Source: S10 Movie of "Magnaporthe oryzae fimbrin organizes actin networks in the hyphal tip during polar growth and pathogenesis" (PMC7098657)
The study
The authors delete the fungus's single fimbrin gene, MoFim1, and use live-cell imaging to test what the protein does in actin organisation, hyphal growth, vesicle transport and plant infection.

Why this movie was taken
It is one of a series in which GFP-tagged proteins of the secretory pathway are compared in wild type and mutant. Here the tagged protein is Myosin5, a class V myosin, an actin-based motor that transports vesicles; it is expressed from its native promoter (green). Top panel: wild type (WT, strain Y34). Bottom panel: Mofim1 knockout mutant. Each panel shows the end part of one vegetative hypha, with its tip towards the right. The paper's live imaging used a Zeiss LSM880 Airyscan confocal microscope. The printed clock (min:s) runs from 0 to 06:43.8 over 28 frames, about 15 s apart on average. Scale bar 5 µm.

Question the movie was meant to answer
Where is Myosin5-GFP in the hypha over time, and does its distribution differ between wild type and the Mofim1 mutant?

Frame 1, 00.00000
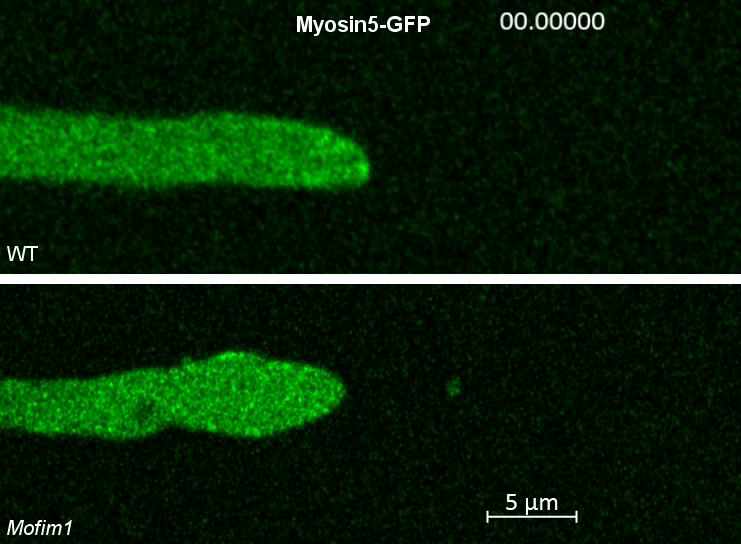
A fungal hypha grows only at its apex, where secretory vesicles deliver membrane and wall-building enzymes. In other filamentous fungi, microtubules carry vesicles over long distances, then class V myosin takes them along actin cables to the Spitzenkörper, the vesicle cluster behind the growing tip, and to the apical membrane; in Aspergillus the motor's place at the tip depends on actin (PMC3237463). Fimbrin cross-links actin filaments. It is best known from endocytic actin patches just behind the tip, but in M. oryzae MoFim1 has been reported both in a subapical collar and at the Spitzenkörper (PMC10803693). Deleting it therefore asks whether the motor can still gather at the apex without cross-linked actin, by altered tracks or, indirectly, by faulty membrane recycling.

At the start, most Myosin5-GFP in both strains lies throughout the cytoplasm, probably as motor not engaged in transport. The wild-type hypha also concentrates some at its extreme apex, in a small, slightly off-axis spot, consistent with motors arriving at a polarised tip. The mutant hypha shows no such apical cap; its motor fills the cytoplasm evenly, with interior grain no coarser than detector noise, and the cell bulges behind a tapering tip, suggesting poorly focused growth. A dim gap in its cytoplasm is probably a vacuole that excludes the motor. One frame cannot show whether either tip is extending.

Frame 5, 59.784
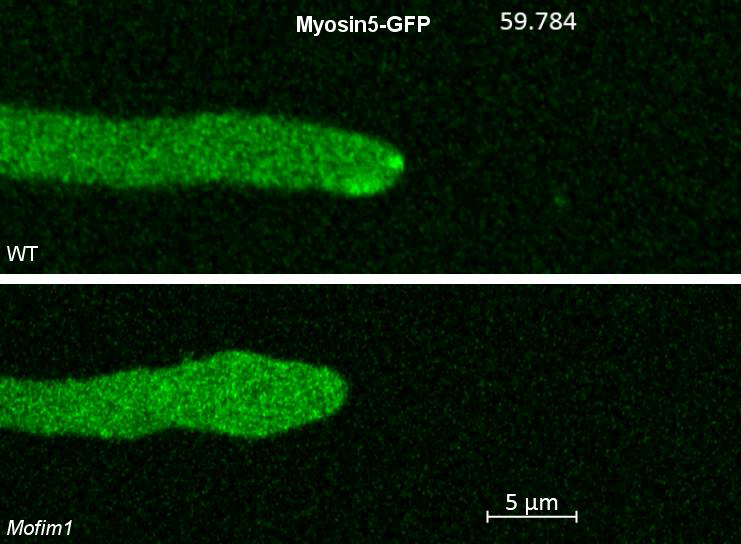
The wild-type hypha is extending: its apex advances about 2 µm in this minute while the wall contours farther back stay put, so new surface is being added at the tip. Myosin5 keeps a small focus at the extreme apex throughout and carries it forward with the tip, ending brighter and more compact. Since the focus holds its place as the cell grows past it, motors are probably being resupplied continually along actin, as expected at a Spitzenkörper-like vesicle cluster. A second pool forms about 1.5–3.5 µm behind the apex, first near both flanks, then mostly along one. It may be motor and vesicles on subapical actin, but without an actin marker that is a guess.

The mutant hypha barely extends, within measurement error, and still builds no lasting apical focus. Its motor is present but dispersed, so the defect looks like one of localisation. Poor growth could equally be the cause of the missing focus. The dim gap becomes fainter but stays at nearly the same place, as a small shift of the organelle relative to the focal plane would produce.

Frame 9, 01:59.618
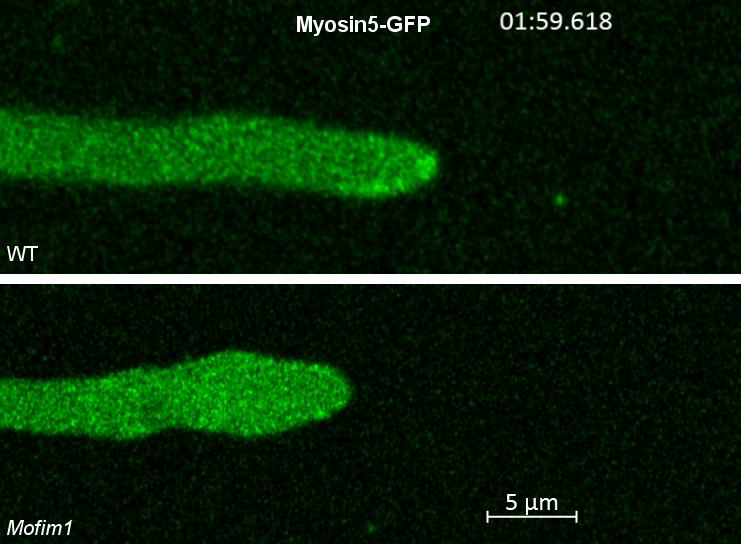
The wild-type hypha keeps elongating at about the same rate, roughly 2 µm in this minute, while Myosin5 at its apex changes shape. The compact focus loosens into a broader cap and then a thinner, dimmer crescent against the apical membrane, before gathering into a spot again. Growth does not visibly slow as it spreads, so steady extension seems not to require one tight focus. Vesicle and motor supply probably fluctuates, though slight focal shifts could contribute. The pool along one flank advances less than the apex and falls farther behind it, stretching forward by the end. It may therefore be tied to cortical or subapical actin rather than to the apical cluster.

The mutant hypha advances only about 0.2 µm, near measurement error, and keeps Myosin5 dispersed with no stable apical cap. The dim gap near the neck behind the bulge stays visible throughout this minute and darkens midway, which supports a lasting organelle, probably a vacuole, shifting slightly through the focal plane.

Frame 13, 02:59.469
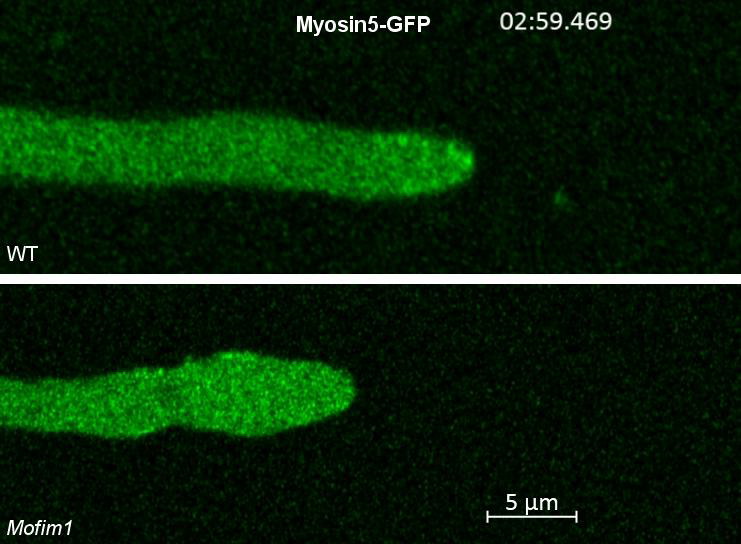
The wild-type hypha keeps adding surface at its apex, advancing about 2 µm in nearly even steps while its Myosin5 cluster disperses and re-forms. The apical signal fades to a weak rim, returns as a bright focus, lengthens into a wedge reaching back from the tip, then spreads off-axis toward one shoulder. Extension does not pause with the fading, perhaps because vesicles already at the tip buffer uneven delivery, though focal shifts remain possible.

Farther back, Myosin5 patches appear on both flanks, fade, and reappear more weakly about 3.5–4 µm behind the advancing apex, now stronger on the flank opposite last minute's pool. This revises the idea of one flank pool left behind: they look more like a renewed zone, perhaps overlapping the subapical collar where MoFim1 has been reported in this fungus (PMC10803693).

The mutant hypha gains about 0.25 µm, bringing its total to nearly 0.6 µm, so it is growing very slowly rather than standing still. Myosin5 remains dispersed, with no apical focus. The dim gap shifts about 1 µm into the neck of the bulge while the cell outline there stays put, as a vacuole carried slowly tipward would do.

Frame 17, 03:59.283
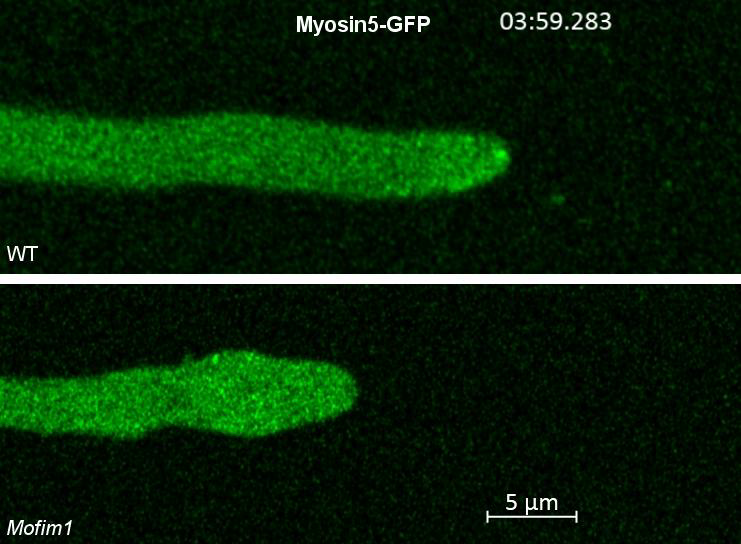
The wild-type hypha keeps growing from its apex, again by about 2 µm in even steps, while Myosin5 returns from an off-axis wedge to the centre of the tip. It first lines the apical membrane as a bright crescent, then gathers into a compact spot, weakens, and ends as a bright focus just inside the apex. The motor cluster therefore seems to re-centre repeatedly, probably as vesicles arrive and fuse.

A Myosin5 patch shows briefly on one flank, then the opposite flank brightens twice, all about 2.5–3 µm behind the apex although the tip has moved on between them. This supports a subapical zone that is renewed as the cell grows.

The mutant hypha gains at most 0.1 µm, its slowest minute so far, and Myosin5 still forms no apical focus. A speck on the bulge's rear shoulder shows faintly midway and clearly at the end, at the same place. Brief cortical gatherings of motor therefore still occur, but away from the tip. The dim gap settles at the neck of the bulge.

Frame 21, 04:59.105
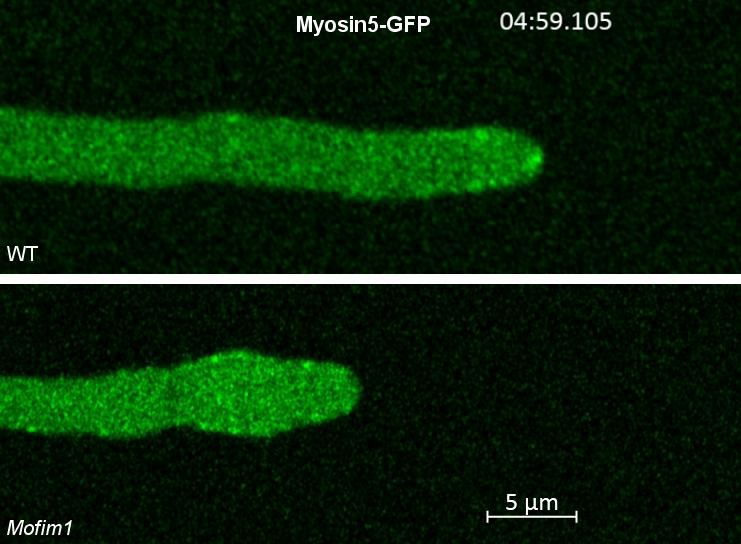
The wild-type hypha keeps extending in even steps, just under 2 µm this minute, while its subapical Myosin5 zone travels with the apex. A patch brightens on the flank opposite last minute's end, spreads, and gathers again, staying about 3.5–4 µm behind the tip as both advance; a fainter spot briefly appears across from it. This strengthens the view of a collar renewed at a set distance, probably organised by cortical actin that re-forms as the cell grows. The apical pool is briefly weak as the flank patch appears, then rebuilds as a bright crescent and contracts to a slightly off-centre spot. Exchange of motor between the two pools is possible, but one coincidence cannot show it.

The mutant hypha gains only about 0.2 µm, and its Myosin5 remains dispersed. The shoulder speck vanishes within 15 s, then lights up again at the same place by the end of the minute, while others come and go on the bulge's crest and flanks. Some cortical sites may therefore gather motor repeatedly, though none is at the apex.

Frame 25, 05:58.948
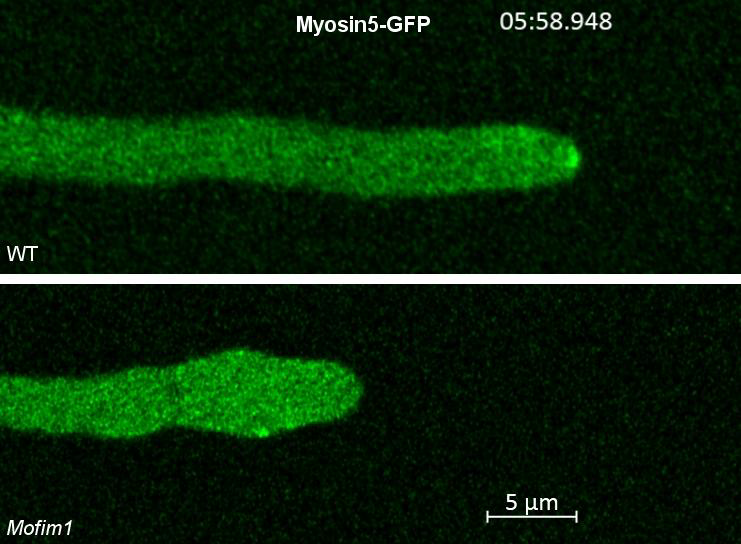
The wild-type hypha keeps adding surface at its apex, about 2 µm in even steps, and this time Myosin5 stays concentrated there throughout. The motor spreads into a crescent at the apical membrane, gathers into a spot just inside it, then brightens and ends pressed against the membrane, still near the growth axis. Motor arrival therefore probably kept pace with loss.

Early in the minute, the subapical zone lights up on both flanks, as a patch on one side and a streak opposite, about 2–4 µm behind the tip; it then fades to a diffuse haze that is still near the apex. Both flanks showing together fits a collar around the cell. Since the apex is bright at the same moment, the earlier suggestion of exchange between the two pools is weakened.

The mutant hypha gains only about 0.1 µm and builds no apical focus, although Myosin5 remains plentiful in its cytoplasm. Two bright cortical spots light up together on one flank, about 2 and 3.3 µm behind the tip, and are gone 15 s later; another appears on the bulge's flank at the end. The motor can thus still gather at the cortex at about the distance of the wild-type collar, but briefly and without an apical pool.

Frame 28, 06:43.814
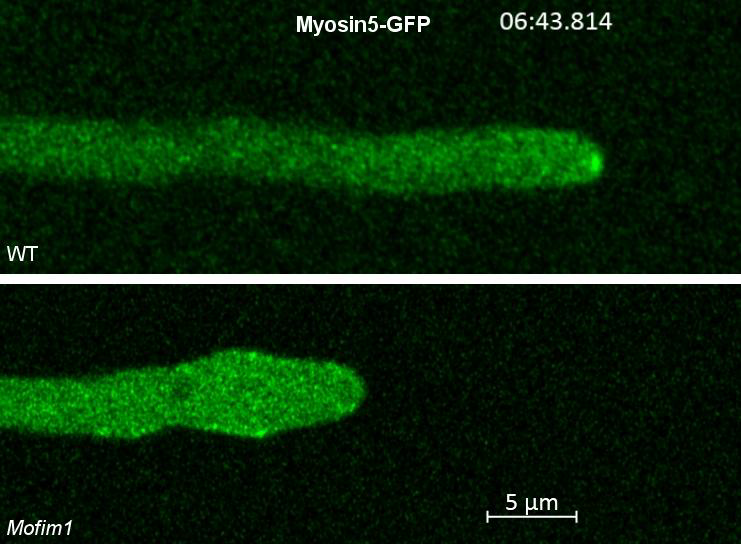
The wild-type hypha keeps its polarised delivery running to the end of the record, advancing about 1.3 µm in these 45 s while Myosin5 stays at its apex. The focus first loosens into a wedge reaching back from the membrane, then tightens into a bright spot that remains as the rest of the cell dims. The older part of the hypha also looks narrower as it dims, so it is probably drifting out of focus, and the contrast with the tip need not mean extra motor arriving there. The subapical collar shows on both flanks 2–4 µm behind the tip, persists as a streak on one, then fades, although focal drift could contribute to that last fading.

The mutant hypha gains about 0.2 µm with Myosin5 still dispersed. A speck on the bulge's flank disappears and returns at nearly the same place, so it may mark a recurrent cortical site. The dim gap stays at the neck of the bulge, still fitting a vacuole.

In these two cells, losing fimbrin goes with losing Myosin5's apical focus, not the motor itself. Whether altered actin tracks, faulty recycling or slow growth is the cause remains open.

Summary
A hypha lengthens by delivering vesicles to its apex; in other filamentous fungi, class V myosins carry them there along actin. The wild-type hypha grew throughout, about 13 µm in 6:44, or nearly 2 µm per minute, while the wall behind the tip stayed put. Most Myosin5 remained diffuse in the cytoplasm, but an apical pool travelled with the tip. It was a faint off-axis spot at 0:00, broadened and weakened at times between 1:00 and 4:00, and regathered repeatedly (3:59, 4:59), probably through changing supply and loss. It was still bright at 6:44, when the older part of the cell had dimmed and narrowed, probably by leaving focus. From about 0:15, a second pool came and went on the subapical flanks, mostly 2–4 µm behind the advancing apex. The Mofim1 hypha gained only about 1.1 µm. Its Myosin5 stayed dispersed, with brief cortical specks, some recurring at one site (shoulder at 3:59 and 4:59; flank at 5:59 and 6:44), but no lasting apical focus. A probable vacuole moved about 2 µm tipward into the neck of its bulge.

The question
In the wild type, Myosin5 is diffuse in the cytoplasm, concentrated in a changing apical spot or crescent, and intermittently enriched subapically. In the mutant, it is abundant but dispersed, without a stable apical pool: the last micrometre averages about 1.2–1.65 times the cytoplasmic signal in the wild type, but only 0.8–1.0 times in the mutant. The contrast is clear at 1:59, 3:59, 4:59 and 6:44, and less marked at 0:00, when the wild-type spot is faint. The movie therefore answers the question clearly for these two cells, but only partly for the strains, each represented by one hypha. The mutant's slow pace is not peculiar to this cell: mutant hyphae in the paper's Snc1 and Lifeact movies grow at 0.2–0.3 µm per minute, against about 1.3 in their wild types. This movie cannot tell whether fimbrin loss misplaces the motor by altering actin, or whether slow growth removes the focus. Separate work reports that Δmofim1 hyphae lack stable actin at the Spitzenkörper (PMC10803693), which makes lost tracks plausible. No complemented strain or actin marker is shown here.

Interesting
1. Wild-type extension stays nearly even (about 0.5 µm per 15 s) while apical Myosin5 spreads, fades and regathers, and step size does not follow apical brightness. Vesicles already at the tip may buffer uneven delivery. I am moderately sure of the pattern, because focus could contribute; the explanation is a guess. Fast volumetric imaging of Myosin5 with a vesicle or exocyst marker, alongside growth rate, would test it.

2. Subapical Myosin5 recurs behind the moving apex, sometimes on both flanks. It may mark the endocytic actin collar, or the rear of the actin cables that, in the paper's Lifeact movie, fan back 3–4 µm from the wild-type apex. I am fairly sure that the zone follows the tip, but unsure of its identity. Co-imaging with Lifeact and tagged fimbrin, plus low-dose latrunculin, would test this.

3. The mutant apex becomes slightly blunter after about 4:00, gaining roughly 0.2 µm in width 1–1.5 µm behind its tip as it creeps forward. Surface may be added over a broad dome rather than at a focused point. I have low confidence, since the change is small and focal drift could alter the outline. Tracking surface-bound beads or pulse-labelled wall in many mutant hyphae, with growth-matched wild-type cells, would test it.

